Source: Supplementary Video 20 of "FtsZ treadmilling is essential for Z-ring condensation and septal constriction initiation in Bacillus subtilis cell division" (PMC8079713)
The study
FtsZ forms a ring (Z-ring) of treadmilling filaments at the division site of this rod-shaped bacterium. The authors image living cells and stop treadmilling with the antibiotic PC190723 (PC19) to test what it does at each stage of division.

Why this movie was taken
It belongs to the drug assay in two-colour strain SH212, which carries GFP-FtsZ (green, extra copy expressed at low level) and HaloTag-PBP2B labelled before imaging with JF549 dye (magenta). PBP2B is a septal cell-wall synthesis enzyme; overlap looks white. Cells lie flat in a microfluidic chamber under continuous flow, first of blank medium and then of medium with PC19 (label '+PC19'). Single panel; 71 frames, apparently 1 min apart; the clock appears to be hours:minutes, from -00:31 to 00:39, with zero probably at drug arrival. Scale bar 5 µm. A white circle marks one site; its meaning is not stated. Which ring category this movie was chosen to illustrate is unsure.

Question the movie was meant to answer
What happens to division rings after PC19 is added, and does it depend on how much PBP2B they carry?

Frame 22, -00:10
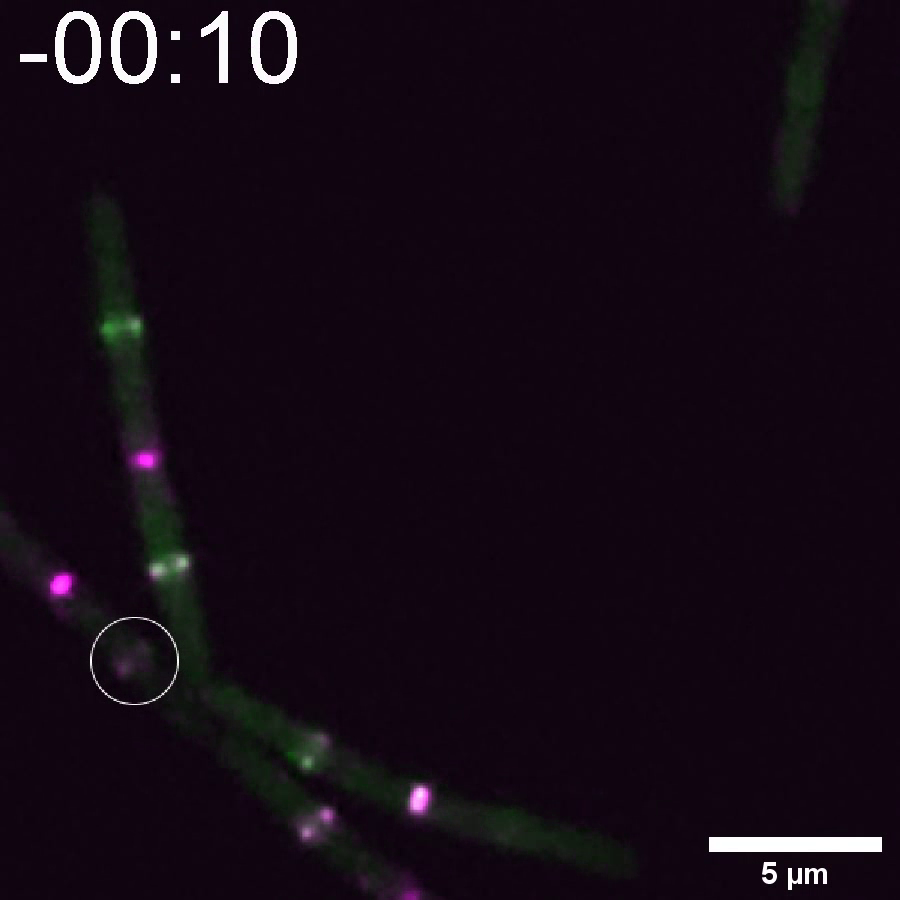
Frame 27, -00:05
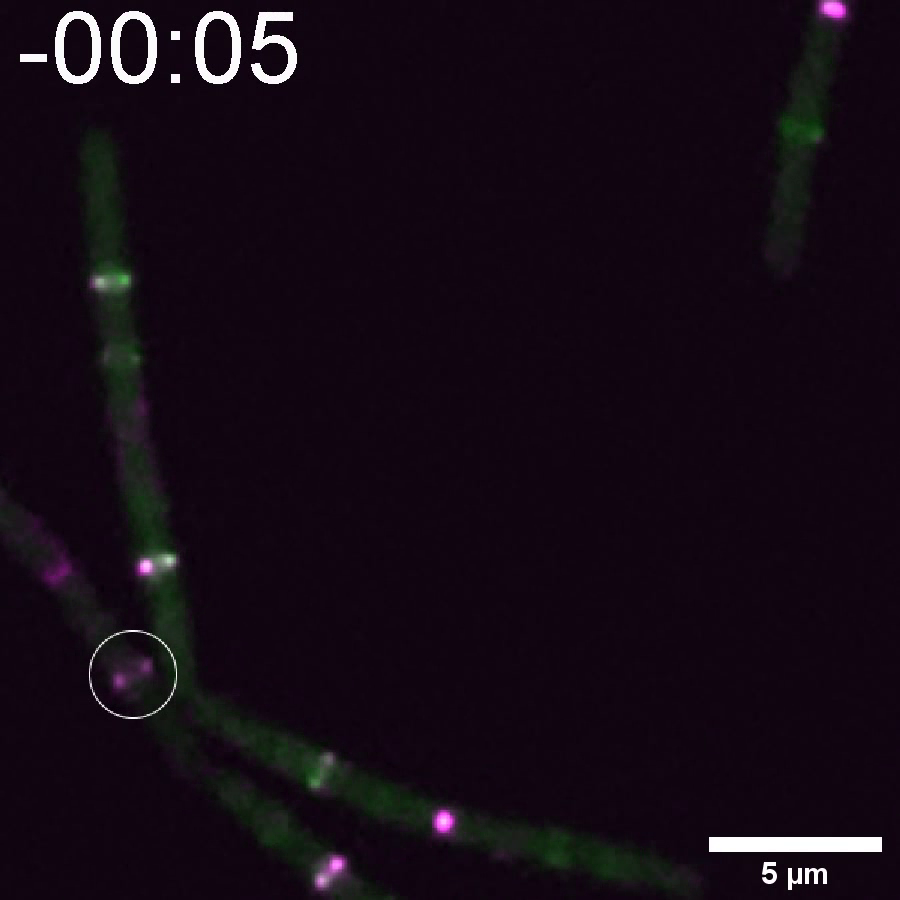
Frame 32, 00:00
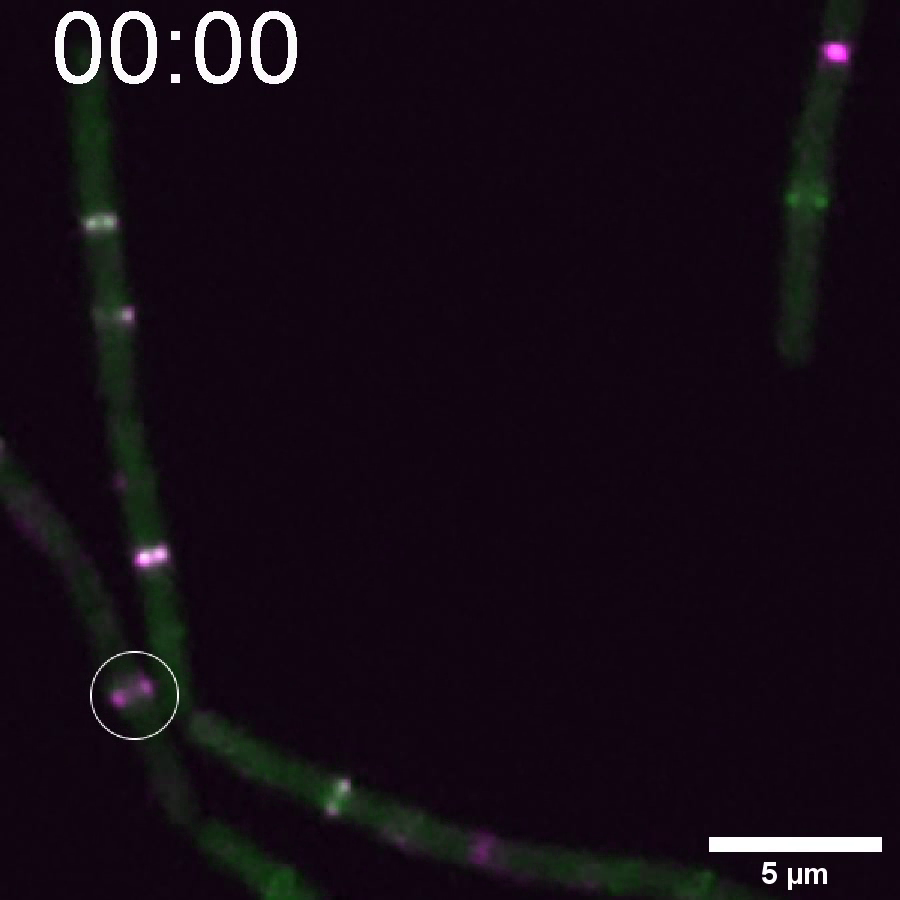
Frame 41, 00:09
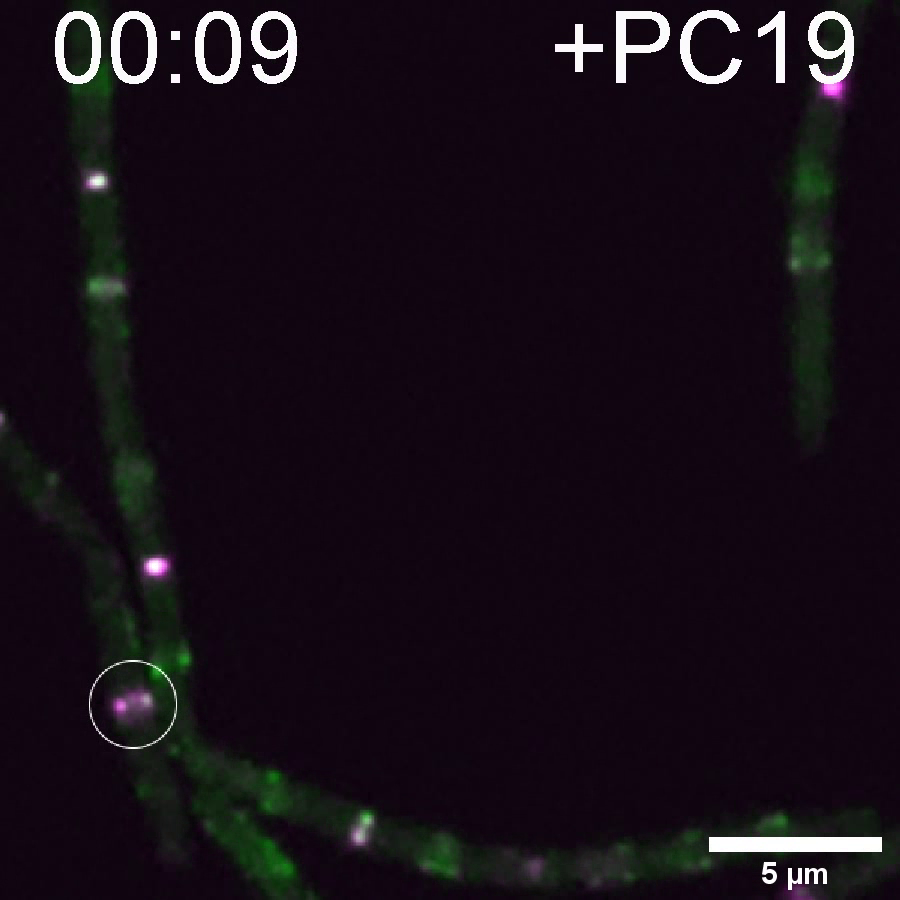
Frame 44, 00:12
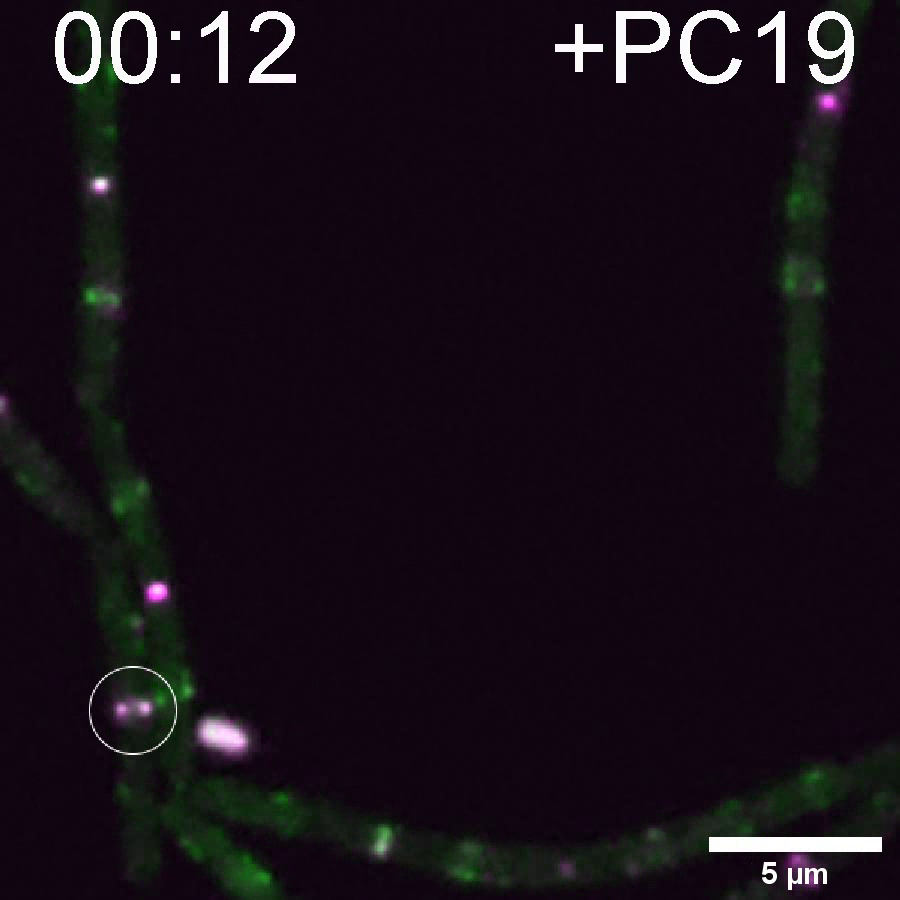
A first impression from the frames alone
PBP2B released by a finished septum may be reused by the next ring in the adjoining compartment. Seen: the oldest upper septum spreads and loses PBP2B around -00:07, and the next ring along gains PBP2B from -00:05 to 00:00. The lower chain's septum beyond the circle releases around -00:05, and the circled site then sharpens into two PBP2B edges. The end septum releases at 00:16-00:19 under PC19, and the young ring beside it gains PBP2B by 00:23-00:24. Known from the background: dye was given before imaging, so new PBP2B should be dark and labelled enzyme at a late ring must be old enzyme. Inference: the movie works as an accidental pulse-chase of recycled enzyme, and local release could help set when a neighbouring ring matures. The circled site already had faint PBP2B spots before the release, and dividing chains would produce some coincidences by chance.

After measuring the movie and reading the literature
Old division enzyme appears in new rings
In one filmed field, a wall-building enzyme dyed before imaging left three finishing division walls while rings next to them gained it, and the dyed total did not rise as the cells grew, so the new rings were probably filled with old enzyme; that it came from the wall next door, or that it sets when a ring matures, is not shown.

PBP2B builds the septal wall. It was dyed before filming and the cells were washed once, so labelled enzyme in late rings should be old. Does it come from the septum that has just finished next door?

First, what is missing. Nothing was photoconverted, so no molecule is followed. Video 19 shows the same field, so the prelabelled case rests on one field. A timing test in continuously made mNeonGreen-PBP2B, matched for ring age, supported the link in Video 22 but not in Video 21. Upper-chain label sums rise around drug arrival and do not balance.

The events are there. Three of three septa that emptied before or at drug arrival had adjoining rings that gained PBP2B, five ring pairs in all. The upper septum fell from 143 to 29 between -11 and -5 min while U1 rose from 24 to about 55 and on to 86. The lower septum fell from 152 to 31 while the circled site rose from about 35 to 118 by +3. Losses begin earlier and are more gradual than the reader wrote, and U2 and the circled site were gaining before most of the loss. Under PC19, one of two emptying septa had a weak neighbour regain (17 to 36, having been 46 before) and the other had none seen.

Reuse of old label is well supported. In the left chains total label went from 1184 to about 1025 by +8 while visible area doubled. My earlier flat whole-field total was partly made by a chain entering, and chains leave the frame, so I claim only that label does not rise. In the first nine minutes, with no cell at the edge, area rose 27% and label fell 10%.

Local supply is weaker. Diffuse PBP2B rose in three of four septum-to-ring compartments. It rose first on the septum side in two, both beside the upper septum, with steady FtsZ signal. Beside the right septum there was no such gradient and FtsZ also rose. Beside the lower septum there was no rise. A shared cell-cycle schedule best explains the timing; old enzyme, partly from a general pool, explains the material.

The paper's text, Fig. 3 and Supplementary Figs 13, 14 and 19-22 treat each ring alone. Departure of PBP-2B from finished B. subtilis septa is known (PMC2844427), as is late PBP2x/FtsW migration to new equators in pneumococcus (PMC6386697). What is left as new is modest: a prelabelled cohort seen in later rings. Photoconverting one late septum would decide the source.

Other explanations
(a) Shared cell-cycle schedule: rings recruit PBP2B when the previous septum is due to close. For: U2 was gaining from -25 and the circled site from -14, before most of the release; Video 21 near 1.05 vs age-matched 1.20. Against: Video 22 near 0.80 vs -0.07, same-ring random-time p=0.001, but overlapping pairs and unvalidated tracking. Best account of timing, 0.85; compatible with reuse as supply.
(b) Capture from a general diffuse pool only. For: that pool is large (upper bound, includes autofluorescence); no diffuse rise beside L0; no near-side gradient beside S. Against: near-side-first rise beside U0 on both sides. As main source, 0.35.
(c) New PBP2B labelled by leftover dye. For: upper-chain sum rises 35-55% from -4 to +3. Against: left-chain total does not rise; one wash and flow; mNeonGreen rich-medium total rises 488 to 2025, although the slow-growth movie rises only about 10% as cells also leave. 0.1.
(d) Focus, bleed-through, scaling, clipping. For: FtsZ in U1 and U2 also rises 15-20% around drug arrival; FtsZ rises in the S compartment. Against: opposite changes at adjacent sites in the same frames; U0 near-side rise (-15 to -9) with flat FtsZ. 0.05 for U0 and L0 pairs, 0.2 for S/R1, 0.4 for the PC19-period U1b regain.

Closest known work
Nearest: PMC2844427 (opened), van Baarle & Bramkamp 2010, B. subtilis. Same: PBP-2B, FtsL and FtsA normally leave completed septa, and Min mutants retain them; FtsA rings vanish and reappear at midcell of the daughters. Differs: no prelabelled enzyme followed to later rings in the passages read.
PMC6386697 (opened), S. pneumoniae: PBP2x and FtsW stay at septa until late, then move to daughter equators. Same kind of relocation; differs in species, and shown by localisation and demographs rather than label totals.
PMC10994842 (opened): slowly diffusing HaloTag-PBP2B outside the septal ring in B. subtilis; no transfer between septa.
PMC9426451 (opened): E. coli FtsN diffuse before midcell recruitment; nothing found on old-septum supply.
PMC5656894, PMC5108771: search hits, not opened.
Left as new: a non-rising prelabelled PBP2B cohort appearing in later rings of the same chains, with a diffuse rise beside one emptying septum.

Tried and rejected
Video 19 as a repeat: same field. First circled-site trace: wrong centre, replaced. Unmatched near/far slopes in Videos 21 and 22 (naive p=0.008, 0.002): superseded by matched controls, 1 of 2. Whole-field label constancy: partly an incoming chain, narrowed to a non-rising left-chain total. Upper-chain mass balance: does not close. Diffuse rise as a general feature: 3 of 4 compartments, near-side-first in 2, both beside U0. Release is not sufficient: no new PBP2B-rich ring beside U2 under PC19. Searches for a pulse-chase of a divisome enzyme found none, limited to this index.

